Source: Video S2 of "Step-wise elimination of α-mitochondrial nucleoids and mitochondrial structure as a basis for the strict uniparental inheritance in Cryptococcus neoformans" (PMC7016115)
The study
The authors mix yeast cells of the two mating types, a and α, which are of equal size, on hay-cube agar at 22 °C. The cells fuse into zygotes, which then grow a hypha. Using fluorescence microscopy, single-cell PCR and gene disruption, they ask what happens to the mitochondria and mitochondrial DNA from each parent.

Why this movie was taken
It follows mitochondria from the α parent in living mated cells. The cross is most likely wild-type a (CAT250) with wild-type α (TLHM15) carrying ATP2:mCherry, a mitochondrial ATP synthase subunit fused to mCherry; the movie's own caption does not name the strains. Red is ATP2:mCherry and marks mitochondria from the α parent. There is one panel: the first frame is phase contrast (green tint) and the last is red fluorescence on a dark background. The movie plays in real time; no clock or scale bar is visible in the two frames supplied, and the frame interval is not stated.

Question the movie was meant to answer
Where in the mated cells is the α-parent mitochondrial label, what form does it take, and does it move over the time filmed?

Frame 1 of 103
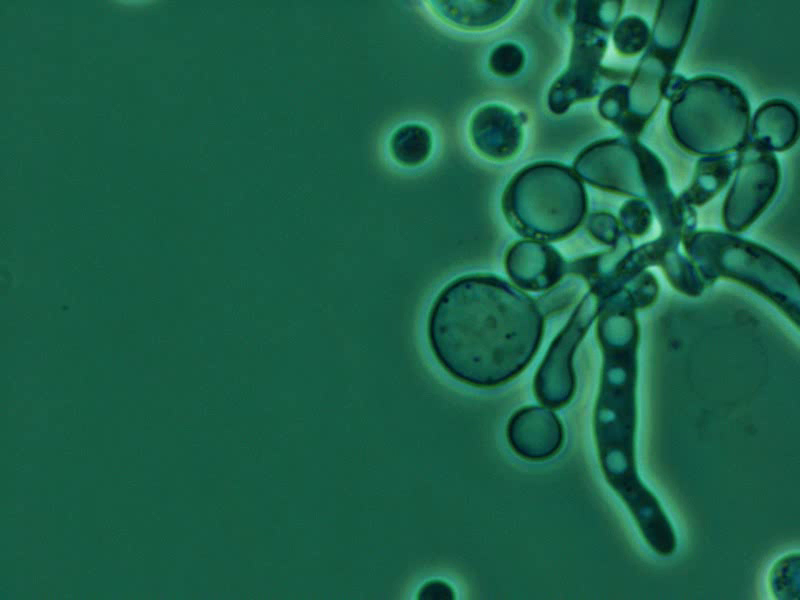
The system is a mating cluster of *Cryptococcus neoformans*, in which a and α yeast exchange pheromones, join through a conjugation tube and fuse. In this species the two nuclei normally stay separate after fusion, and the zygote sends out a dikaryotic hypha supplied with cytoplasm from the fused cells. Both parents bring mitochondria of similar cell-size origin, yet earlier crosses show that progeny inherit mtDNA almost entirely from the a parent. ATP2:mCherry, an ATP synthase subunit, will reveal where α-parent mitochondria lie, whether as tubules or fragments, and whether they move.

Mating and filamentation are already well advanced. Round cell bodies connect through narrow tubes to a crowded junction, from which several elongated cells extend. One hypha-like cell has dense cytoplasm filling its tip and a row of phase-light vacuoles behind it, the arrangement expected of polarized growth, though growth itself cannot be judged from one frame. Several round cells are swollen and pale, with cytoplasm pressed into a thin rim around what is probably a large vacuole; they may have passed cytoplasm into the filaments, or may simply be ageing. Compact, dense yeast nearby appear unmated. Phase contrast identifies neither parent nor mitochondria, so α inheritance remains open.

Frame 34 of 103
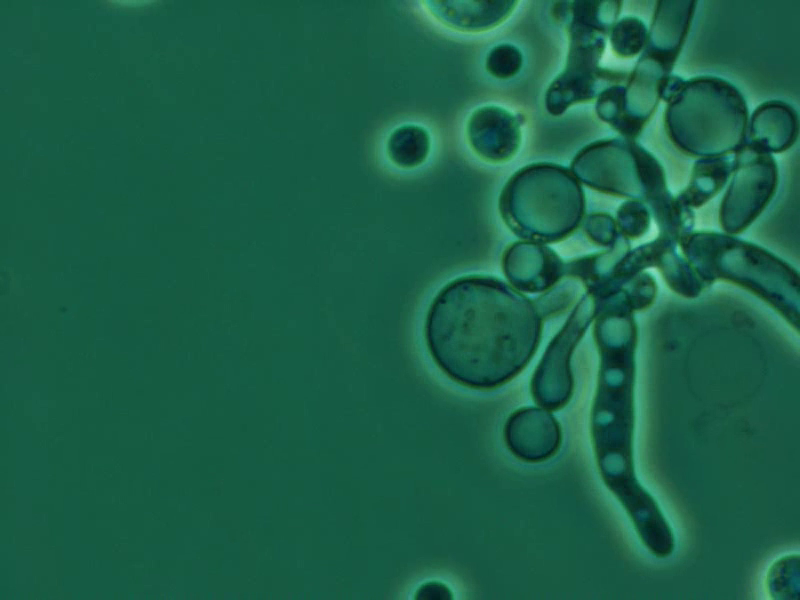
The mating cluster keeps its architecture over this interval. The hyphal tip does not advance and no new bud or septum appears, as expected in real time, because fungal hyphae extend over minutes to hours. The vacuoles along this hypha hold their order and spacing, so its cytoplasm shows no bulk streaming at this resolution.

Motion is confined to particles inside the most vacuolated cells. In the largest swollen cell, pale, blurred granules and a thin strand near the rim rearrange without a common direction, while the few darkest, sharpest granules stay where they are, so two kinds of body are present and only one is loose. A single speck in a neighbouring swollen cell wanders near its centre, and dark granules along the wall of a second, wider filament beyond the junction also shift. Such jitter fits Brownian motion in a watery space and strengthens the earlier reading that a vacuole fills most of these cells. The loose granules are probably vacuolar contents, such as polyphosphate or undigested autophagic remnants; the fixed ones may be held in the thin cytoplasmic rim. The movement shows fluid vacuoles, but does not prove the cells are alive, and α mitochondria remain unseen.

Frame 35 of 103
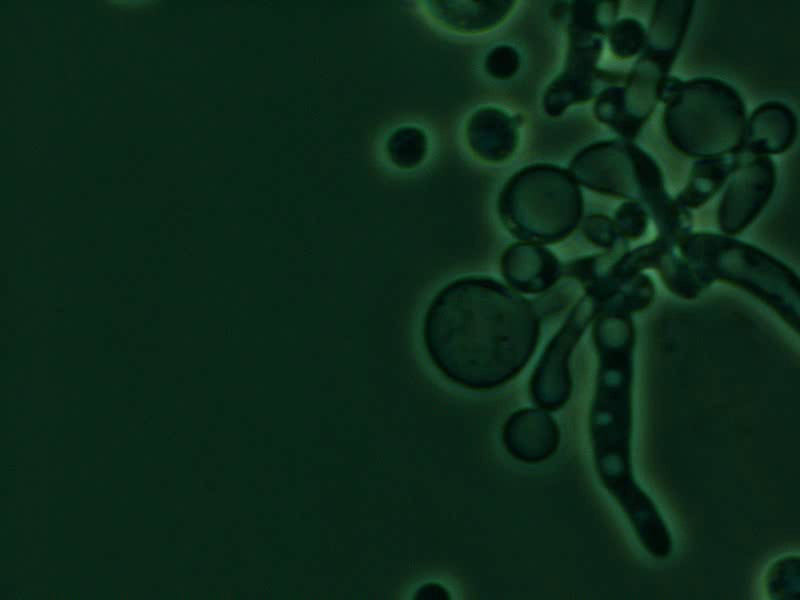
The mating cluster did not visibly change in this single-frame step. Cells and empty agar darken together, so the drop comes from the transmitted light being lowered, probably for the switch to fluorescence, and not from cells losing cytoplasm or lysing. The hyphal vacuoles keep their order, the round cells stay joined to the junction, and the largest swollen cell still holds its loose granules.

This arrangement now serves as a map for the α label. Mitochondria carrying ATP2:mCherry should lie in cytoplasm: the dense hyphal tip, the bridges between vacuoles, the crowded junction, or the thin rims of swollen cells. Signal inside a vacuole would be harder to interpret, because in other yeasts mCherry resists vacuolar proteases and can outlast the mitochondria delivered there by autophagy. No α-parent signal can be distinguished yet, so its location, form and movement remain open.

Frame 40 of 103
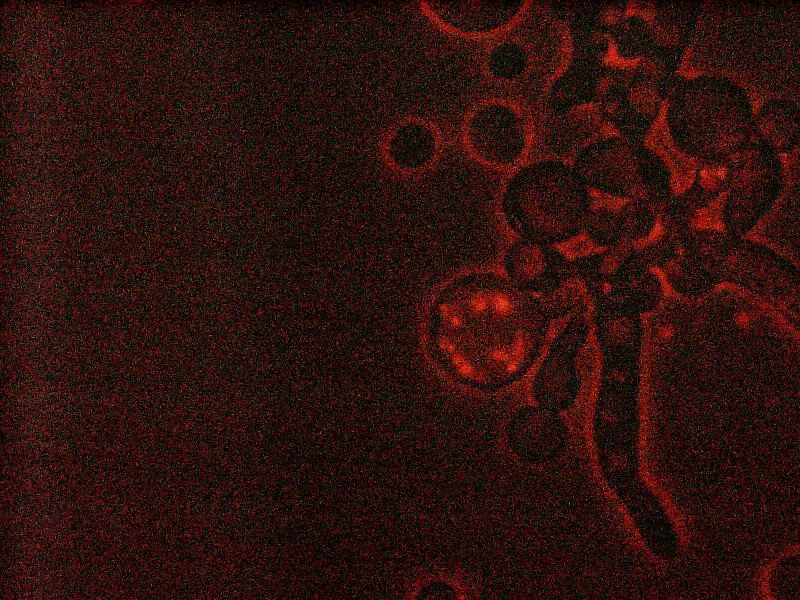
The α-parent label is concentrated in the largest swollen round cell, which is therefore probably the α parent. ATP2:mCherry forms separate spots and short clumps there, mostly in a broken ring inside the cell edge, rather than a continuous tubular network. These may be fragmented mitochondria in cytoplasm squeezed around the vacuole, or mitochondrial remnants inside it; most spots lie well inside the wall, which leans toward the second. The earlier note's view that this cell's moving granules were not mitochondria is now less secure, though matching spots to granules is uncertain.

The vacuolated hypha shows no comparable spots along its shaft or at its dense tip, so little α label seems to have entered it, although dim mitochondria could be lost in the noise. A smaller pair of spots lies beyond the junction in a short, cytoplasm-dense cell, beside that cell's phase-light vacuole; which parent it came from is unclear. Glow around cells and in gaps is probably leftover phase light, not mCherry. Over this brief view the main spots keep their arrangement, so directed transport is not evident.

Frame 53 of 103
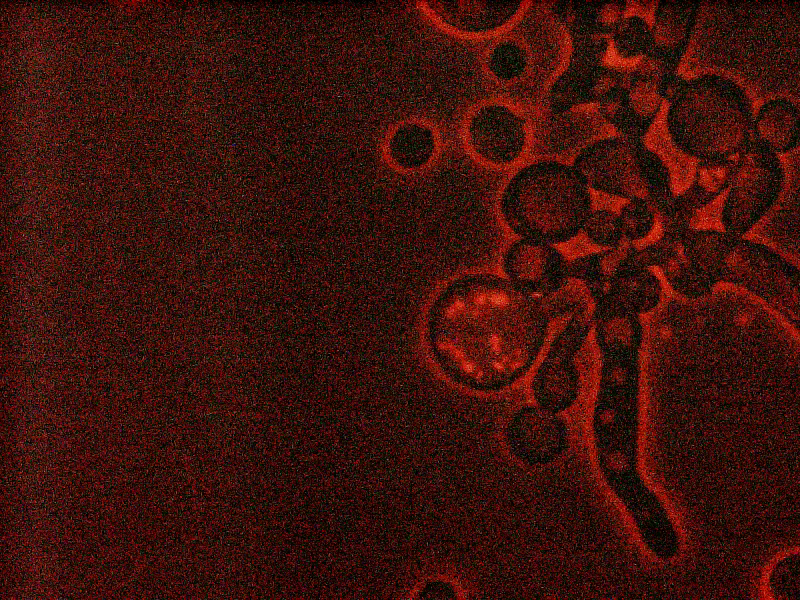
The α-parent mitochondrial label is moving, but only locally, within the swollen round cell. ATP2:mCherry spots still form a broken ring, yet its pieces regroup: the two spots on the upper rim away from the junction swing round until they line up with the brighter upper pair in a row, while the curved clump on the side nearest the hypha loosens and one elongated spot now lies farther inward. Neighbouring spots shift in different directions, as the loose granules did in phase contrast, which makes it more plausible that those granules carry the label. Loose fragments jostling in a vacuole would behave this way, as would small mitochondria in mobile cytoplasm around it; fission and fusion cannot be told from overlapping spots.

No spot passes from this cell toward the junction or hypha. The evenly placed round bodies now visible along the hypha match its phase-light vacuoles, revealed by returning transmitted light, so they are not evidence of α mitochondria arriving. The pair beyond the junction now merges with the light from its cell's vacuole and is harder to judge as mCherry.

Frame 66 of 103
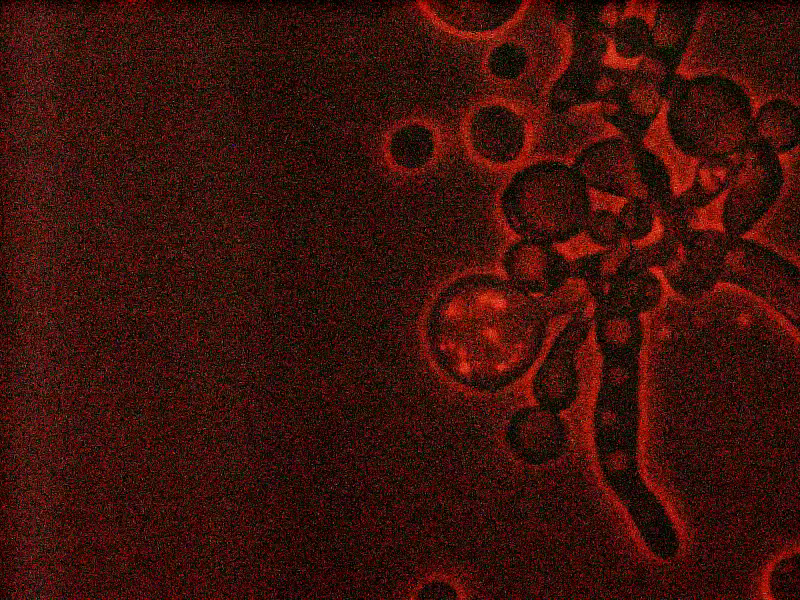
The swollen cell keeps its α-parent label and goes on mixing it, with one labelled body now reaching the cell's middle. Most ATP2:mCherry spots stay in the broken ring, a little inside the cell edge. The elongated spot already displaced inward moves on to lie near the centre, and the row on the upper side draws into two broad clumps. The pattern changes within a few frames, neighbours do not share a direction, and each spot wanders back and forth so that its net displacement is a small part of its path. That favours particles drifting in fluid over transport along cytoskeletal tracks, and makes mitochondrial remnants inside the vacuole somewhat more likely, although mitochondria in thin cytoplasm above or below it would also appear central. Because transmitted light is mixed in, the spots' brightness may not be mCherry alone.

No spot enters the narrow neck toward the junction. The hyphal vacuoles hold position and the tip stays without distinct spots. The α label is therefore mobile inside its cell, but is not seen being passed on.

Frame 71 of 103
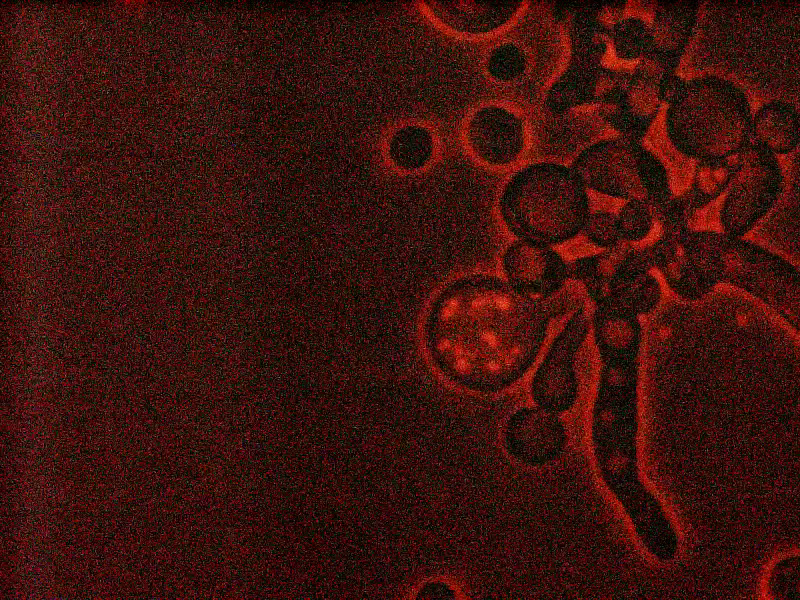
The swollen cell keeps shuffling its α-parent label in small, uncoordinated steps. The broader of the two upper ATP2:mCherry clumps stretches into a short bar, then resolves into at least two neighbouring spots, while the central spot shifts only slightly and those along the lower side re-space. Such quick loosening suggests the clump was separate bodies lying close together or overlapping, rather than one fused mitochondrion dividing, though fission cannot be excluded. Specks outside the cells and the hyphal vacuoles stay put, so the motion belongs to this cell's interior and is not drift of the whole sample.

The label now looks like compact, roundish bodies with no tubules joining them. That fits fragmented mitochondria or their remnants in fluid, but these positions do not separate vacuole from surrounding cytoplasm. No spot enters the neck, and the hypha gains none, so passage of α mitochondria is still not seen.

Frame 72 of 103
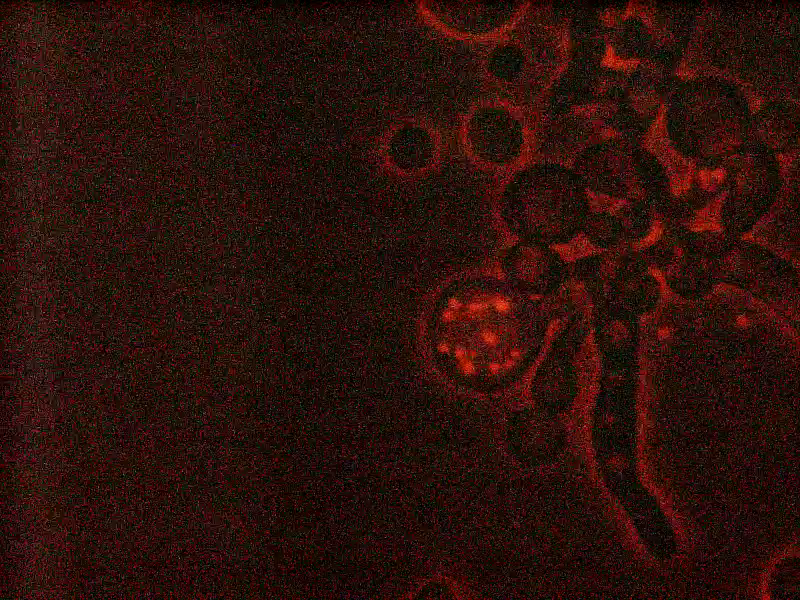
The α-parent label barely moves in this single-frame step, but its identity becomes clearer. Transmitted light drops, so the hyphal vacuoles and the halos around cells fade, while the spots in the swollen cell stay bright and stand out from its darkened interior. They are therefore probably emitting ATP2:mCherry fluorescence, which eases the earlier worry that phase light made much of their brightness. They remain separate compact bodies around the edge and centre, with no tubules between them. The spot on the upper side farthest from the neck now resolves into two, which may be sharper contrast rather than division.

The hyphal shaft and tip show no comparable spots, strengthening the case that little α label has entered. The pair beyond the junction also stays bright, so it could be mCherry after all; but gaps between cells and specks outside them persist too, so brightness alone cannot settle it. Vacuole and cytoplasm remain unseparated.

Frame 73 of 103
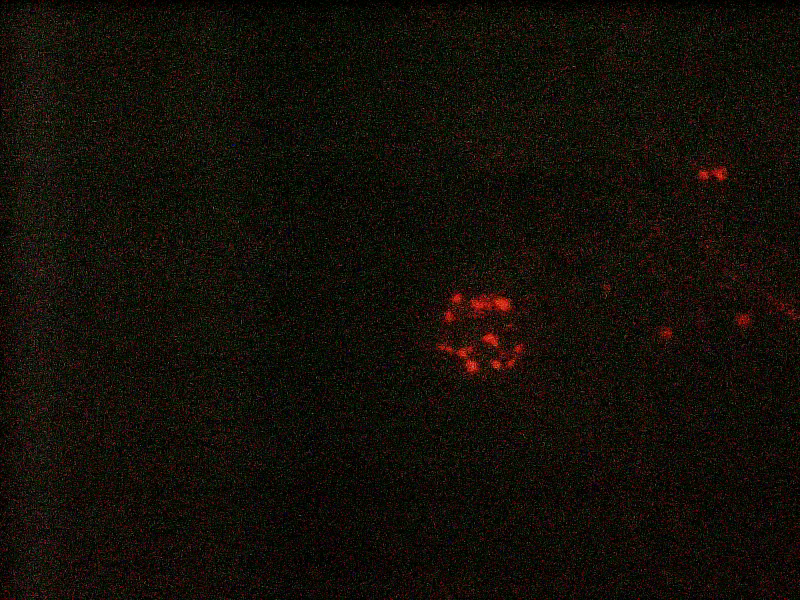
The α-parent label now stands alone, and most of it lies in the swollen round cell. With transmitted light essentially gone, the glow between cells and the hyphal vacuoles vanish, but this cell's spots persist, so they emit in the ATP2:mCherry channel. They form a broken ring with a short, bent body near the centre. Some neighbours along the upper and lower sides nearly touch, but no continuous network appears; the label is fragmented or clumped. Spots shift only slightly in this step, and vacuole and cytoplasm still cannot be told apart.

The vacuolated hypha holds no distinct spots in its shaft or tip, the clearest sign yet that little detectable α label has entered it. Other parts of the cluster are not empty. The pair in the short, dense cell beyond the junction is truly fluorescent. One faint speck sits in the junction near the hyphal base, clearly above noise, and a faint line runs along one wall of the second, wider filament. Each could be a little α label outside the swollen cell or autofluorescence. Two specks in the agar, next to phase-dark debris, also glow, so red emission alone does not prove α mitochondria.

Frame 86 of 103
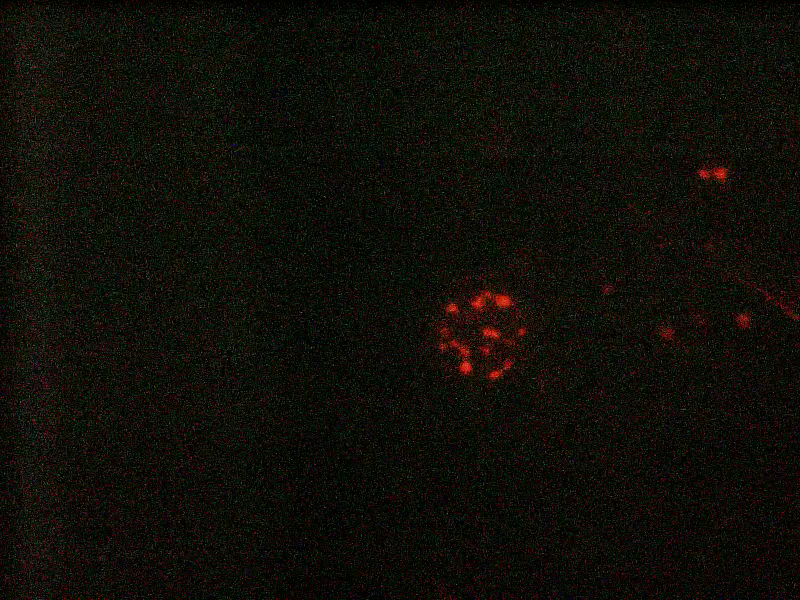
The swollen cell's α-parent mitochondrial bodies keep moving when only their fluorescence is visible, so the label itself is mobile. The ATP2:mCherry bodies shift separately by about 2–3% of the cell's diameter per frame. Two on the upper side away from the junction give way to one resolved spot, the lower chain loosens and leaves a small spot farther inward, and the central body changes its tilt. Overlap or a change of focal depth could explain these changes, so they do not show fusion or fission. The pair beyond the junction stays fixed, ruling out sample drift.

The bodies' mean squared displacement grows in proportion to elapsed frames, the signature of Brownian motion rather than of tethering or track-based transport. Most also lie well inside the cell edge, typically about two-thirds of the way out from the centre. Both favour remnants in vacuolar fluid over mitochondria held in a thin peripheral rim, without excluding loose cytoplasm above or below the vacuole.

The faint speck near the hyphal base stays in one place and is real, though its source is unknown. The faint line lies inside the second, wider filament, along one wall; it may be a little label there or autofluorescence. No labelled body is seen leaving the swollen cell or entering either filament.

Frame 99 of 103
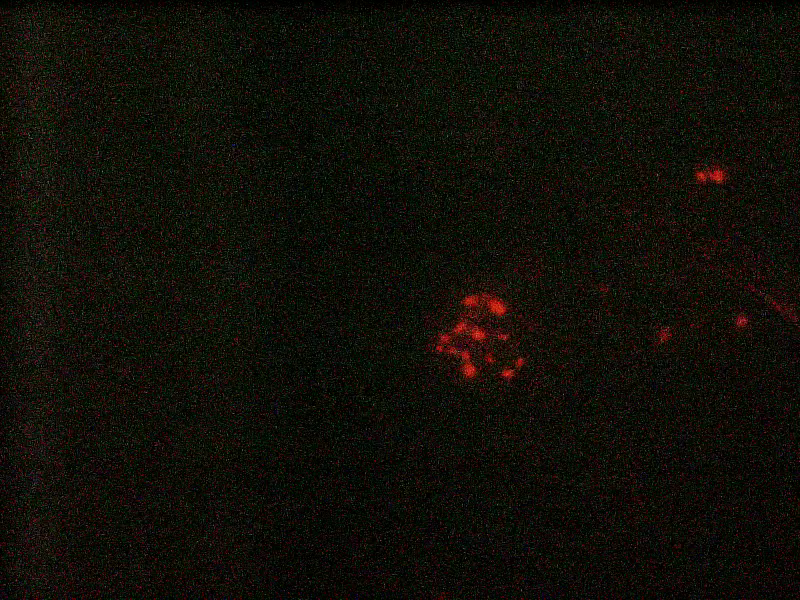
The α-parent mitochondrial bodies keep rearranging inside the swollen cell as a random walk with a few longer excursions. The ATP2:mCherry body on the upper rim away from the junction slides inward until it joins a slanting row with the central body. One on the junction side also moves inward, while a pair on the lower rim travels together along the edge toward that side, by about a seventh of the cell's diameter. For the bodies as a group, however, one move hardly predicts the next and spread still grows in proportion to elapsed frames, so Brownian motion in fluid remains the simplest account. Only close neighbours tend to move together, as expected if they share local fluid or are loosely joined. Weak flow or a tether on a few bodies remains possible, but no body heads into the neck.

The two upper clumps end as an arched bar, and the slanting row nearly touches. Both may be overlap in projection, so fusion into tubules is not shown. The outlying signals make only a tiny shared shift at the end, too small and too uniform to explain these movements. The faint speck near the hyphal base stays put, and no α label is seen passing into the hypha.

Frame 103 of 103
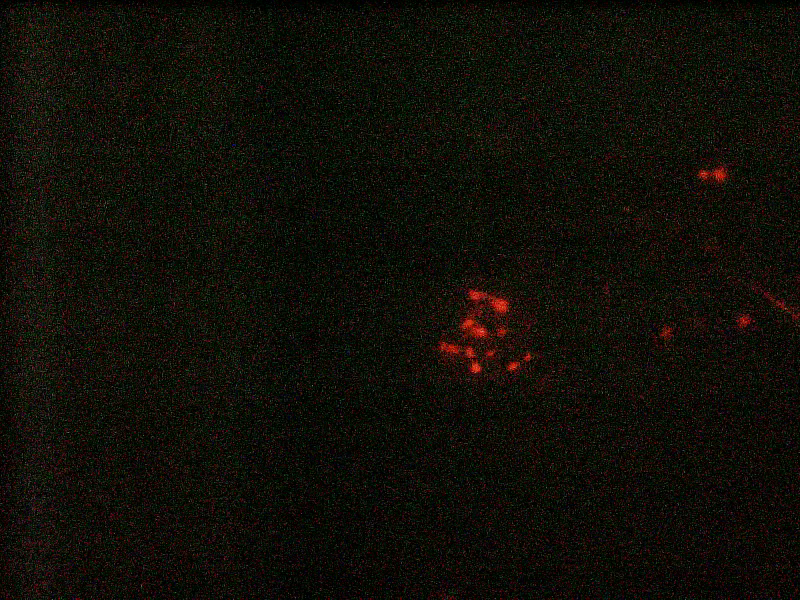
The swollen cell is still rearranging its α-parent mitochondrial bodies as the movie ends, without visibly exporting any. The outlying signals share a small drift, but larger relative movements remain: one ATP2:mCherry body closes on its central neighbour, and the cluster on the rim away from the junction gathers into a short bar. The lower pair continues along the edge toward the junction side and separates slightly, yet stays with the cell's other bodies. The arched bar at the top persists but tilts. Contact or overlap explains these shapes as well as fusion.

Across the movie, about four-fifths of the localized fluorescence is in this probable α parent, as compact bodies that spread from a ring toward the centre by Brownian-like motion. That favours remnants afloat in the vacuole over a working mitochondrial network, though no vacuole marker proves it. The vacuolated hypha has no distinct bodies, which fits poor entry of α mitochondria, but loss by degradation or dim label there would look similar. The dense cell's pair, the junction speck and the faint line in the wider filament remain unexplained, so exclusion elsewhere is not shown. The movie does not follow mtDNA or a-parent mitochondria.

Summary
In *Cryptococcus neoformans*, a and α yeast fuse, and the zygote sends out a hypha supplied with their cytoplasm. Progeny are known to inherit mtDNA mainly from the a parent. No clock is visible, so times are frame numbers.

In frames 1–35, phase contrast shows a cluster already mated. A vacuolated hypha leaves a crowded junction, a second, wider filament lies beyond it, and a large, swollen round cell joins the junction by a narrow neck. The hypha does not visibly grow, but pale granules jostle inside the swollen cell while its darkest granules stay fixed. By frame 40, ATP2:mCherry appears as spots in that cell, probably the α parent. Leftover transmitted light complicates frames 40–72; from frame 73 fluorescence stands alone. The labelled bodies wander like Brownian particles, well inside the cell edge, and a broken ring gradually spreads across the cell's middle by frame 103. None is seen entering the neck, and the vacuolated hypha stays without distinct bodies. The motion and position favour mitochondrial remnants in vacuolar fluid, though no vacuole marker confirms it.

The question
The movie answers this largely. About four-fifths of the localized fluorescence lies in one swollen round cell attached to the mating junction, clearest in frames 73–103. It takes the form of compact spots and short clumps, with no continuous tubular network. It moves: mean squared displacement grows in proportion to elapsed frames, successive moves are nearly independent, and outlying signals stay almost fixed. Movement remains inside that cell, and no body is seen passing to the hypha.

Dim or degraded label in the hypha would look the same as failure to enter. A fixed pair in a short, dense cell, a speck at the junction and a faint line in the wider filament have no certain source. Cell identity is inferred from the label. ATP2 is nuclear-encoded, so after fusion newly made protein could in principle reach mitochondria of either parent [PMC7559238]. Neither mtDNA nor a-parent mitochondria are followed.

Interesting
1. The labelled bodies move like free particles in a cell almost filled by a vacuole (frames 73–103), as its loose phase-contrast granules seem to do (frames 1–34). Its α mitochondria may have been taken into the vacuole. Confidence is moderate. Disposal there need not decide inheritance: crosses with autophagy mutants keep the usual a-parent bias [PMC7559238]. A vacuole-membrane dye, a membrane-potential dye and an autophagy mutant would test location, function and route.

2. Labelled bodies wander freely yet none enters the neck (frames 73–103). The cell's dark outline seems to continue across the neck's mouth, so a wall or vacuole membrane may close it; a short recording could also miss rare passage. I am confident of the random motion, not of the barrier. A cell-wall stain and a diffusible cytosolic marker would show whether the neck is open.

3. A fluorescent pair in a short, dense cell stays fixed while the swollen cell's bodies move, and a faint line runs along one wall of the wider filament (frames 73–103). They could be α mitochondria held in firmer cytoplasm, or autofluorescence, since debris in the agar also glows. Confidence is low. Unlabelled crosses, spectral imaging and z-stacks would identify their source.

